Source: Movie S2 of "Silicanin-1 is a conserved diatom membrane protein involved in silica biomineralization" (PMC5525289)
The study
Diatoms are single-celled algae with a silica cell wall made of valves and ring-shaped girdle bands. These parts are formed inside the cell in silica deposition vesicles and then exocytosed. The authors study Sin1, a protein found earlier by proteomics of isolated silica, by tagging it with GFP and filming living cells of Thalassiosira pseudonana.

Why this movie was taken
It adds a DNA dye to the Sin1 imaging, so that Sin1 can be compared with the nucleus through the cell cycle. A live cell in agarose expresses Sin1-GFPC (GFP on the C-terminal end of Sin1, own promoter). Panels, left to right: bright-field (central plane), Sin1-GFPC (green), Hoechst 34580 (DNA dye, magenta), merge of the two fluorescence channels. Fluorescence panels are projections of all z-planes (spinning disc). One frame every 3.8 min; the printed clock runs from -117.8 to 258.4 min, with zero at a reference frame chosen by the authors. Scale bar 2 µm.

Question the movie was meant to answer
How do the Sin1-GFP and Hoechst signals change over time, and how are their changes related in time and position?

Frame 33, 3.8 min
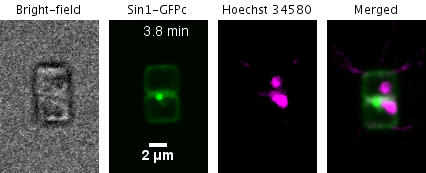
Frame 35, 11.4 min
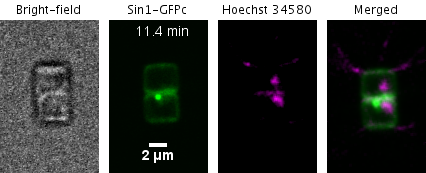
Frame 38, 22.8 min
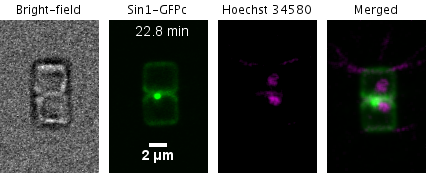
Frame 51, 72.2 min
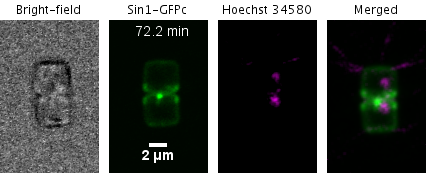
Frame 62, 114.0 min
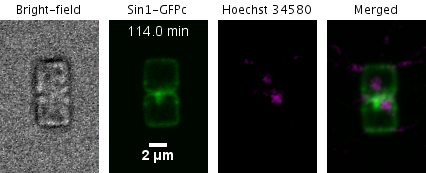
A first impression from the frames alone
The pause before Sin1 gathers again is nearly constant, while the gathering phase varies. Seen: the plate collapses at 3.8 min and rim spots appear from about 38 min. The first rim release is complete by 91.2 min and the second gathering is distinct from about 125 min. The second release is complete by 193.8 min and the third gathering appears by about 231.8 min. The pauses are therefore about 34, 34 and 38 min, whereas the two completed rim gatherings last about 50 and 65 min. Inference: the cell may need a fixed recovery time after release, for membrane retrieval, SDV assembly or silicic acid loading, while the time to fill and release a band is set separately. The notes described rounds but not this split. Caveats: this is one sister pair, onset depends on when weak spots pass detection, and faint spots were already present at 114-118 min.

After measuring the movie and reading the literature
No fixed silent pause between Sin1 rim rounds
In one filmed pair of diatom sisters the wall-building protein Sin1 gathers at the cell rims in repeated rounds, but in the clearest round it starts to build up again at once after release, so the reported constant 34-minute pause depends mainly on when faint spots become visible.

First, the limits. Tests of constancy across many cells, or under changed silicic acid or temperature, cannot be run. There is one sister pair with three intervals, and the interval after plate collapse cannot be scored cleanly.

After division each daughter makes a valve and then girdle bands. Sin1-GFP shows a bright mid-cell plate, then paired rim spots that brighten, vanish abruptly and reappear nearer the old valve. The reader proposed a nearly constant pause of 34-38 min after each release.

The rounds are real. The plate collapses by 3.8 min, rims release at 87.4-91.2 and 190.0-193.8 min, and a third gathering is rising at the end.

The silent pause fails where it is best measured. After release 1, all four of four rim sites rise inside the supposed pause, mean 0.85 +/- 0.07 grey levels per min, from the first 15 min and in five window choices, while off-band windows are flat or falling. The same fit recovers an injected 34-min pause at 34 min (29-37), so it could have seen one.

The other two intervals are weaker. After release 2 the mean rises faster than an injected 38-min pause allows, but the first 15 min are nearly flat; two of four sites clearly rise, one is borderline and the lower-right site is compatible with a full pause. After plate collapse, residual mid-cell signal makes the result inconclusive.

Equality depends on the criterion. At an absolute threshold of 35 the lags are 19, 30 and 53 min; the reader's onsets were called at excesses of 38, 37 and 21. Against my reading, at relative thresholds rounds 1 and 2 agree in the mean (38 and 38 min at 40% of plateau), although single sites scatter from 8 to 46 min. This describes a similar rise time, not a silent gap, and round 3 has no plateau to compare.

The one other cell (Movies S1 and S3 are one recording) has a single round; its sisters release about 10.5 min apart.

Fig. S8 of the paper brackets girdle-band biogenesis as starting directly after valve exocytosis, though its traces stay nearly level for perhaps 20-35 min in one cell or the other. I found no paper with a constant pause.

Seen: repeated rounds, prompt rise after release 1, unequal absolute lags. Untested: cause, recovery mechanism, and SDV identity in this movie. For this pair, a fixed silent recovery time is not supported; short lags are possible.

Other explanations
1) Constant silent pause of about 34-38 min. For: spots become obvious near those times; lower-right site after release 2. Against: 4 of 4 sites rise after release 1. Likelihood 0.04.
2) Short variable lag, 0-20 min. For: fitted mean onsets 15 and about 10-13 min after release in rounds 1 and 3; near-flat first 15 min in round 3. Against: none after release 1; intervals wide. Compatible with the main explanation. Likelihood 0.5.
3) Constant time to reach a given fraction of plateau, with variable dwell afterwards (a weaker form of the reader's split). For: 38/38 and 46/42 min at 40 and 50% in the mean trace of rounds 1 and 2. Against: only two rounds, sites scatter 8-46 min, round 1 contaminated by mid-cell signal. Likelihood 0.2.
4) Falling flank creates the rise. Against: raw band +0.73 per min against -0.15 to -0.04 off-band. Likelihood 0.03.
5) Later rounds are slower through bleaching or light stress. For: slope halves. Against: mean cell green steady until about 224 min. Undecided.

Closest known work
Nearest: PMC5525289 (source, opened), Fig. S8: accumulation and release at girdle-band sites. Same process; differs in showing one band in one cell with no inter-round interval.
PMC5647440 (opened, passages): TpSAP1 and TpSAP3-GFP at forming valves and girdle bands; no successive-round timing in passages read.
PMC9886994 (opened, passages): valve exocytosis and membrane loss, few signs of endocytic retrieval; no girdle-band intervals in passages read.
PMC6599040 (opened, passages): Sin1 knockouts; girdle bands made in interphase, no live timing in passages read.
Six searches gave no report of a constant pause. Left as new: only timings of two complete rim rounds in one pair (about 84 and 104 min between releases).

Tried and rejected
Per-site hinge onset in round 1: residual plate signal and a moving bright particle enter the window (upper-right reads 72 at 11.4 min), so round 1 is left unresolved. Movie S3 as a replicate: same recording as S1. Rim slopes in S1/S3: displayed rims saturate near 240-255. Duplicate frames: none. Falling background: excluded by off-band windows. Window choice: round 2 robust in five variants; round 1 is not (slope -0.01 over 34 min with window maximum).

